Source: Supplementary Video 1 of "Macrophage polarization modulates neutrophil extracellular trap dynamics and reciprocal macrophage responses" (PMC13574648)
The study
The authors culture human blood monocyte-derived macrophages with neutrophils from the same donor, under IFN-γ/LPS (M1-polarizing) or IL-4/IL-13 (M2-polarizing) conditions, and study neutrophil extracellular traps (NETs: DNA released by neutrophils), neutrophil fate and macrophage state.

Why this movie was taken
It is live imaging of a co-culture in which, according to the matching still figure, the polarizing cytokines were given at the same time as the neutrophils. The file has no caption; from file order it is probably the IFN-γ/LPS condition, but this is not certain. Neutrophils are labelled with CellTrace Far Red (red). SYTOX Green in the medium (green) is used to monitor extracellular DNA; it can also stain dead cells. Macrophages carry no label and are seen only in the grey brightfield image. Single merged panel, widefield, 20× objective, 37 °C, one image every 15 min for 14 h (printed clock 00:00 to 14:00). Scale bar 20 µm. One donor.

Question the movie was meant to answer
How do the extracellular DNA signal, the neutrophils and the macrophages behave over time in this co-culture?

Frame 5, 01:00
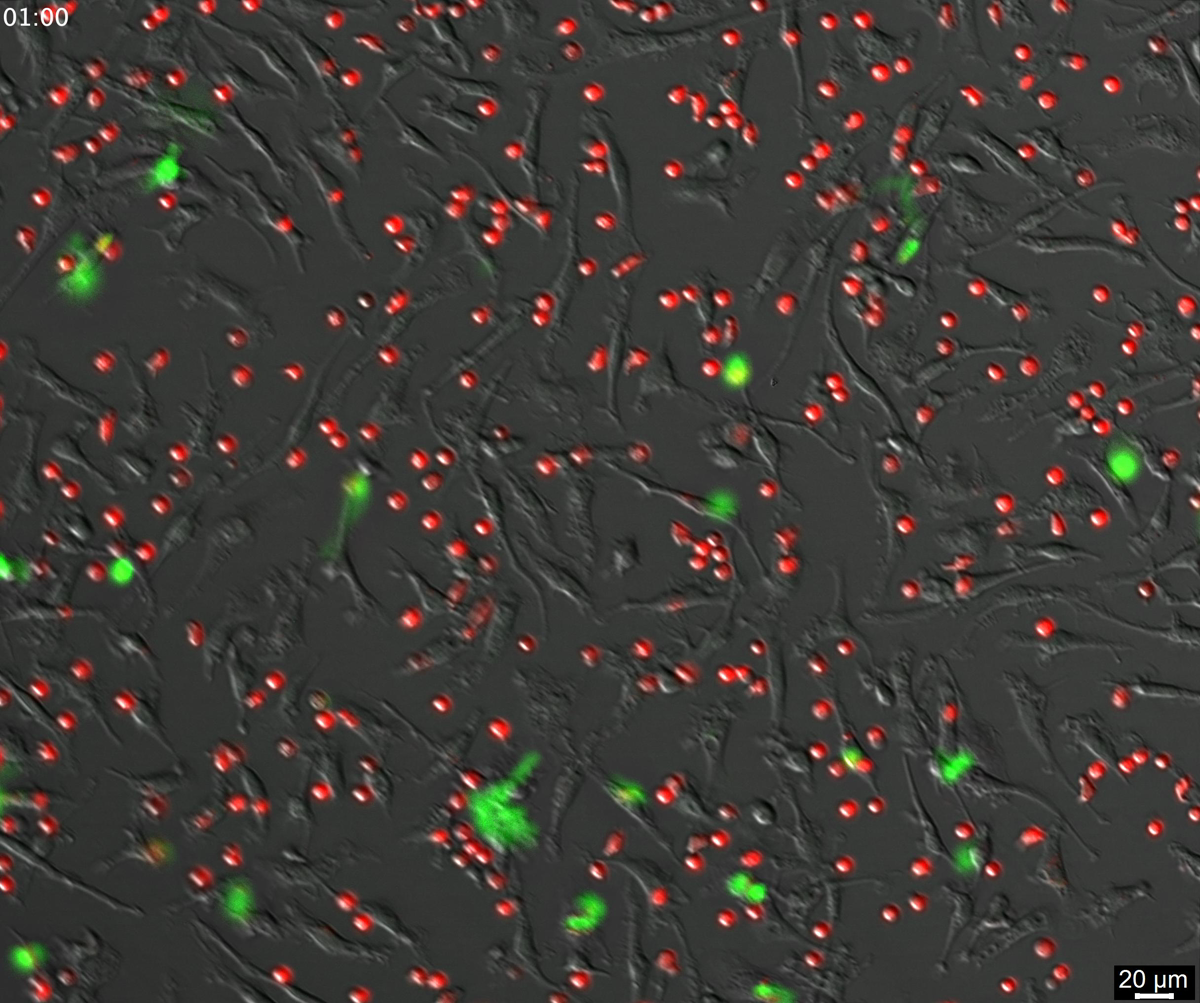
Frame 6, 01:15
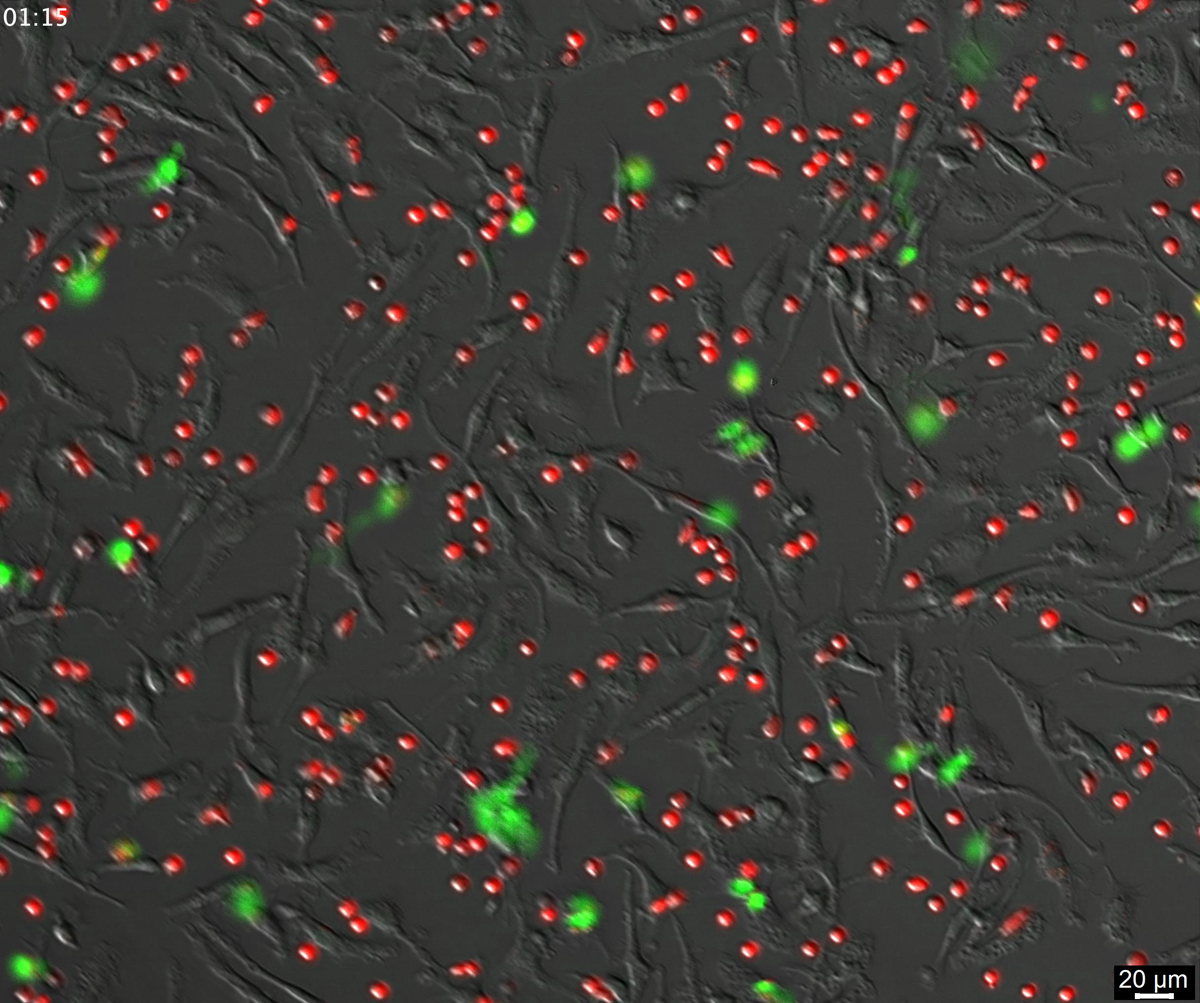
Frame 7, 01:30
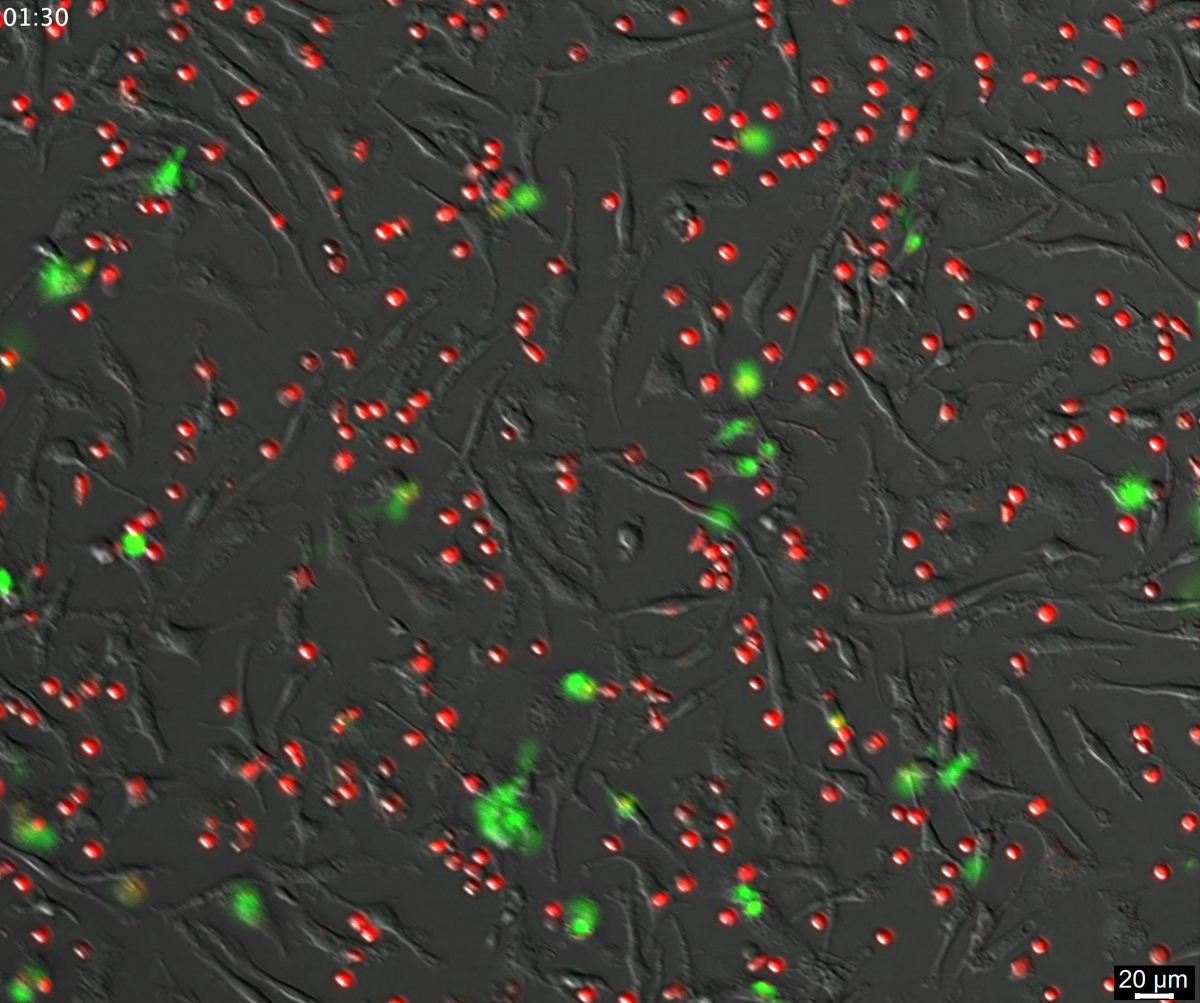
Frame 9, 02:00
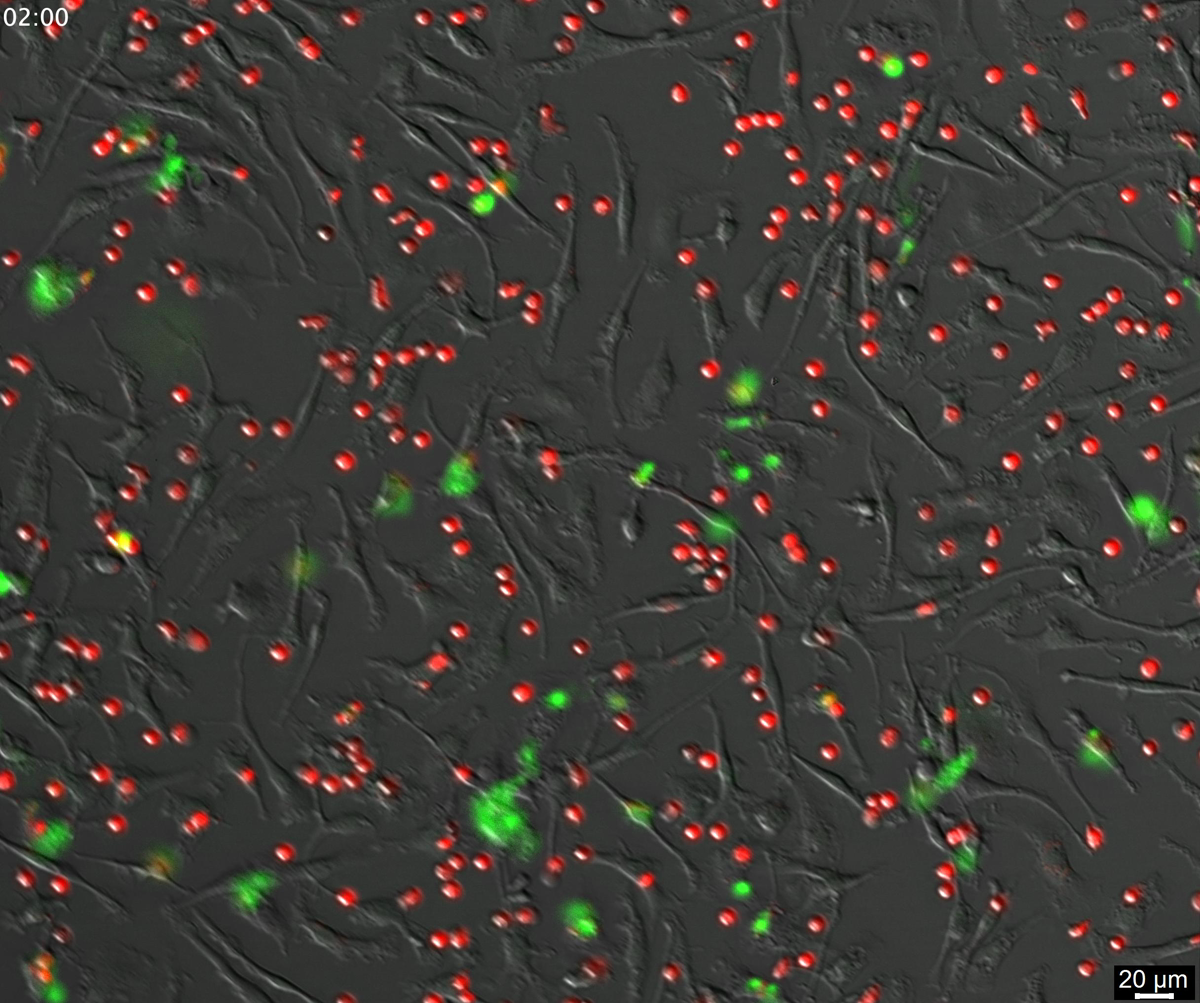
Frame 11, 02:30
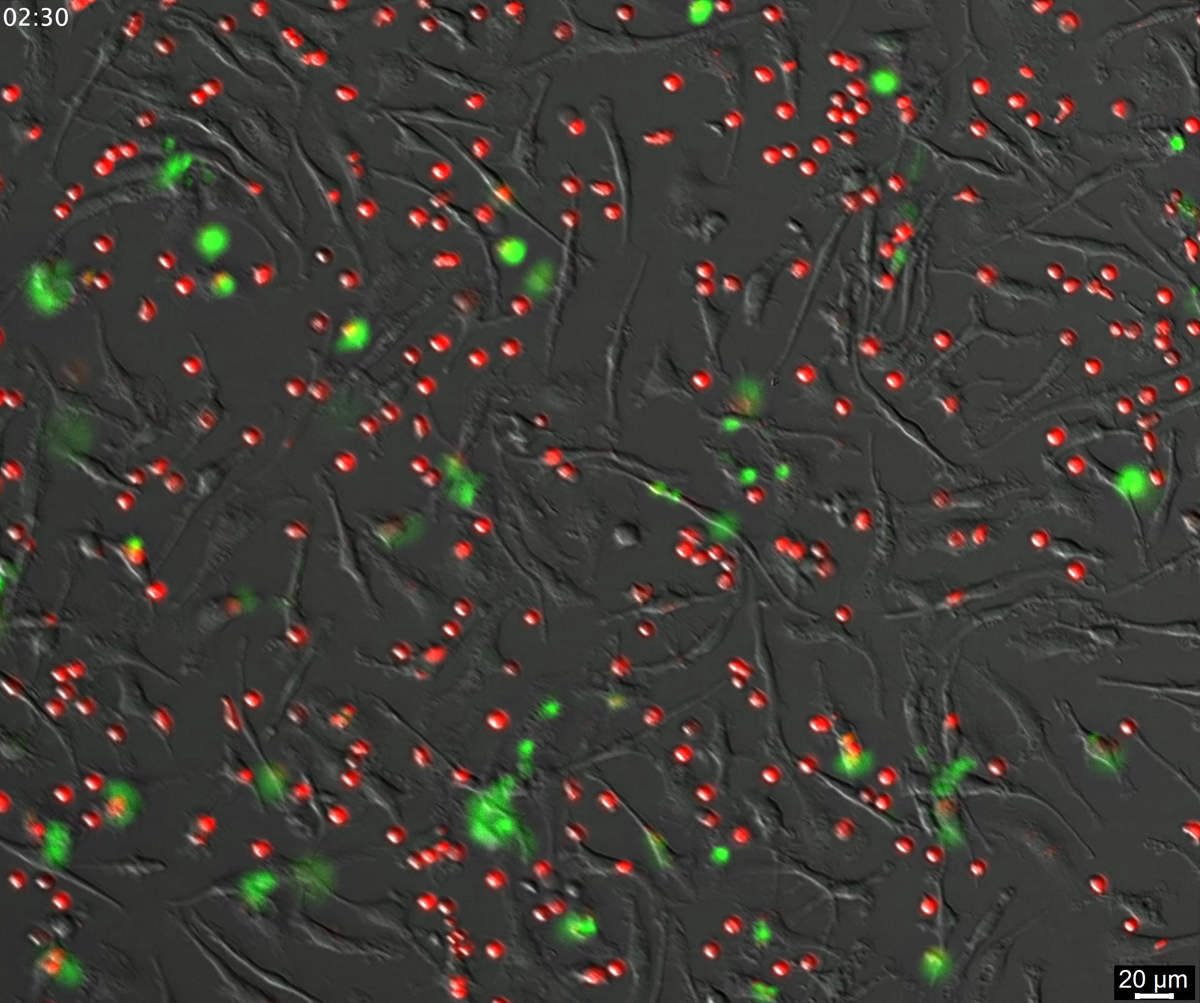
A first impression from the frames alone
Macrophages gradually acquire a faint, diffuse SYTOX signal without the bright staining of a ruptured cell. In the frames, macrophage bodies go from grey to faintly SYTOX-positive, clearly so from about 09:00. The notes put the rise at four- to five-fold over background by 14:00. It develops while the discrete SYTOX area is falling, so signal may be moving from extracellular deposits into or onto macrophages. SYTOX is normally excluded by intact cells. The signal could therefore be ingested DNA, a thin chromatin coat, slow dye uptake by fluid-phase endocytosis, slight membrane leakage or rising autofluorescence. If it is ingested DNA, it would give a per-cell readout of clearance.

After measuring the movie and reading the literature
Macrophages slowly gain faint DNA-dye spots
Over 14 hours in two movies, macrophages as a group gain faint green spots about the size of a cell nucleus, but the movies cannot tell whether this is dye leaking into their own nuclei, swallowed neutrophil DNA, or cells under stress.

The tests that would settle this cannot be run on the deposited files: there is no nuclear stain, no macrophage-alone movie and no dye-free movie. One test I could run, following single spots, came out against a steady rise in every cell.

As a population, macrophages do become greener. Background-corrected signal climbs almost linearly from 0.26 to 2.62 grey levels over 14 h, with flat background and focus. The second movie, presumed to be the other polarizing condition, shows 0.28 to 2.01. So the rise is seen in 2 of 2 movies and starts well before 09:00.

It is not diffuse. The median macrophage pixel does not change; the signal lies in compact patches about 10 x 7 um. In places sampled without looking at green, about 22 of 40 cells had one compact patch, by eye. That size and position suit a nucleus, but a large phagosome could look similar.

Per-spot behaviour is mixed. Of 176 tracks lasting at least 2 h, 46 rose, 70 were flat and 60 fell. Those starting faint mostly held or rose (90 of 100); those starting brighter mostly fell (50 of 76). Some fading clumps look like swallowed or degraded DNA. The data suggest two kinds of signal: a faint persistent one and a brighter one that fades, though regression to the mean exaggerates the contrast.

Simple transfer from deposits does not explain the whole rise: the bright area falls by 6 h and then levels off while the faint signal continues, and the two do not covary. Brightness is nonetheless weakly higher near past deposits.

Nor is good health shown. In the main movie spots on rough cells doubled while those on smooth cells did not become more numerous, although smooth-cell spots brightened. Of four steady tracks viewed, two stayed elongated to the end and two ended in shrunken cells. Neutrophils also show a small upward tail.

I lean towards slow dye entry with nuclear binding (about 45%), then ingestion (about 30%) and stressed leaky cells (about 15%). Each has precedent: NET engulfment (PMC7977263), and nuclear SYTOX in reversibly permeabilized cells (PMC5574961).

The paper suggests macrophages process DNA and says this was not measured. Figure 4C could not be opened. The useful message is a caution: late faint green here should not be read as clearance, or as extracellular DNA, without controls.

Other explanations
1. Ingested extracellular DNA as the main source, about 30% (contributor in some cells, about 80%). For: brighter tracks fade (50 of 76); a clump over a macrophage fades from peak 76 to 12; proximity correlation; PMC7977263 shows engulfed SYTOX-labelled NETs (though retained up to 48 h). Against: rise continues after deposits level off; r = -0.04. Single-oval shape argues weakly against it; a phagosome could look alike at this resolution.
2. Stressed or dying macrophages becoming leaky, about 15%. For: spots on rough cells double while those on smooth cells do not become more numerous in the main movie. Against: equal brightness on smooth and rough cells (rho -0.02 to 0.03); smooth-cell spots also brighten; in Video2 smooth-cell spots go from 36 to 45 per frame. The roughness measure was not validated against known dead cells. This overlaps with the leading reading.
3. Rising autofluorescence, about 8%. No no-dye control; not excluded.
4. Display, focus, compression or bleed-through, about 2%. Background and sharpness are flat. Surface chromatin: signal does not follow the cell outline.
5. Illumination or dye toxicity as cause of the leak: not separable from the leading reading or rival 2.
Neutrophil comparison is mixed: median excess stays 2 to 3, but the fraction above 6 goes from 0.03 to 0.11-0.16 (main) and 0.01 to 0.07-0.11 (Video2), so I do not claim the effect is macrophage-specific.

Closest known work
Nearest: PMC7977263 (opened). Synovial CD14+ macrophages engulf SYTOX-labelled NETs and keep the signal up to 48 h. Same: SYTOX inside macrophages. Differs: pre-labelled NETs, free dye removed.
PMC5574961 (opened): SYTOX Green in reversibly permeabilized, mostly viable tumour cells ends in the nucleus, with dose-dependent kinetics. Differs: ultrasound, minutes to hours, not macrophages.
PMC7673375 (opened): ATP opens P2X7 in human monocyte-derived macrophages to ethidium. Differs: added ATP, 20 min, flow cytometry.
PMC12350110 (opened): viable macrophages with SYTOX Orange on released and cytoplasmic DNA, nucleus largely unstained; if our spots are nuclear, the location is opposite.
PMC13574648 (source, opened): DNA processing by macrophages suggested, unquantified.
Left as new: only the time course and compact shape of the faint signal in these two movies.

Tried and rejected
- Whole-frame percentiles: dominated by bright bodies.
- Pooled bright-to-faint mass balance: saturated, not used.
- First spot linking from the last frame: 21 of 120 and 19 of 135 tracks lasted 4 h, 48% and 68% rising, median start 21.4 to end 14.1 in the main movie. Replaced by jump-free tracks, which also show no general per-cell rise. At 4 h or more: 6 of 12 and 6 of 15 rose, 6 and 6 fell.
- Gallery of 48 spots was chosen for compact, non-red spots, so it cannot show that compact spots are typical; replaced by the green-blind sample.
- Spots over red were excluded, so ingested red-labelled material is under-counted.
- Distance to past bright places is not contact history; cells move about 12-13 um/h.
- My first version said 'living' macrophages and 'typically one per cell'; both withdrawn.

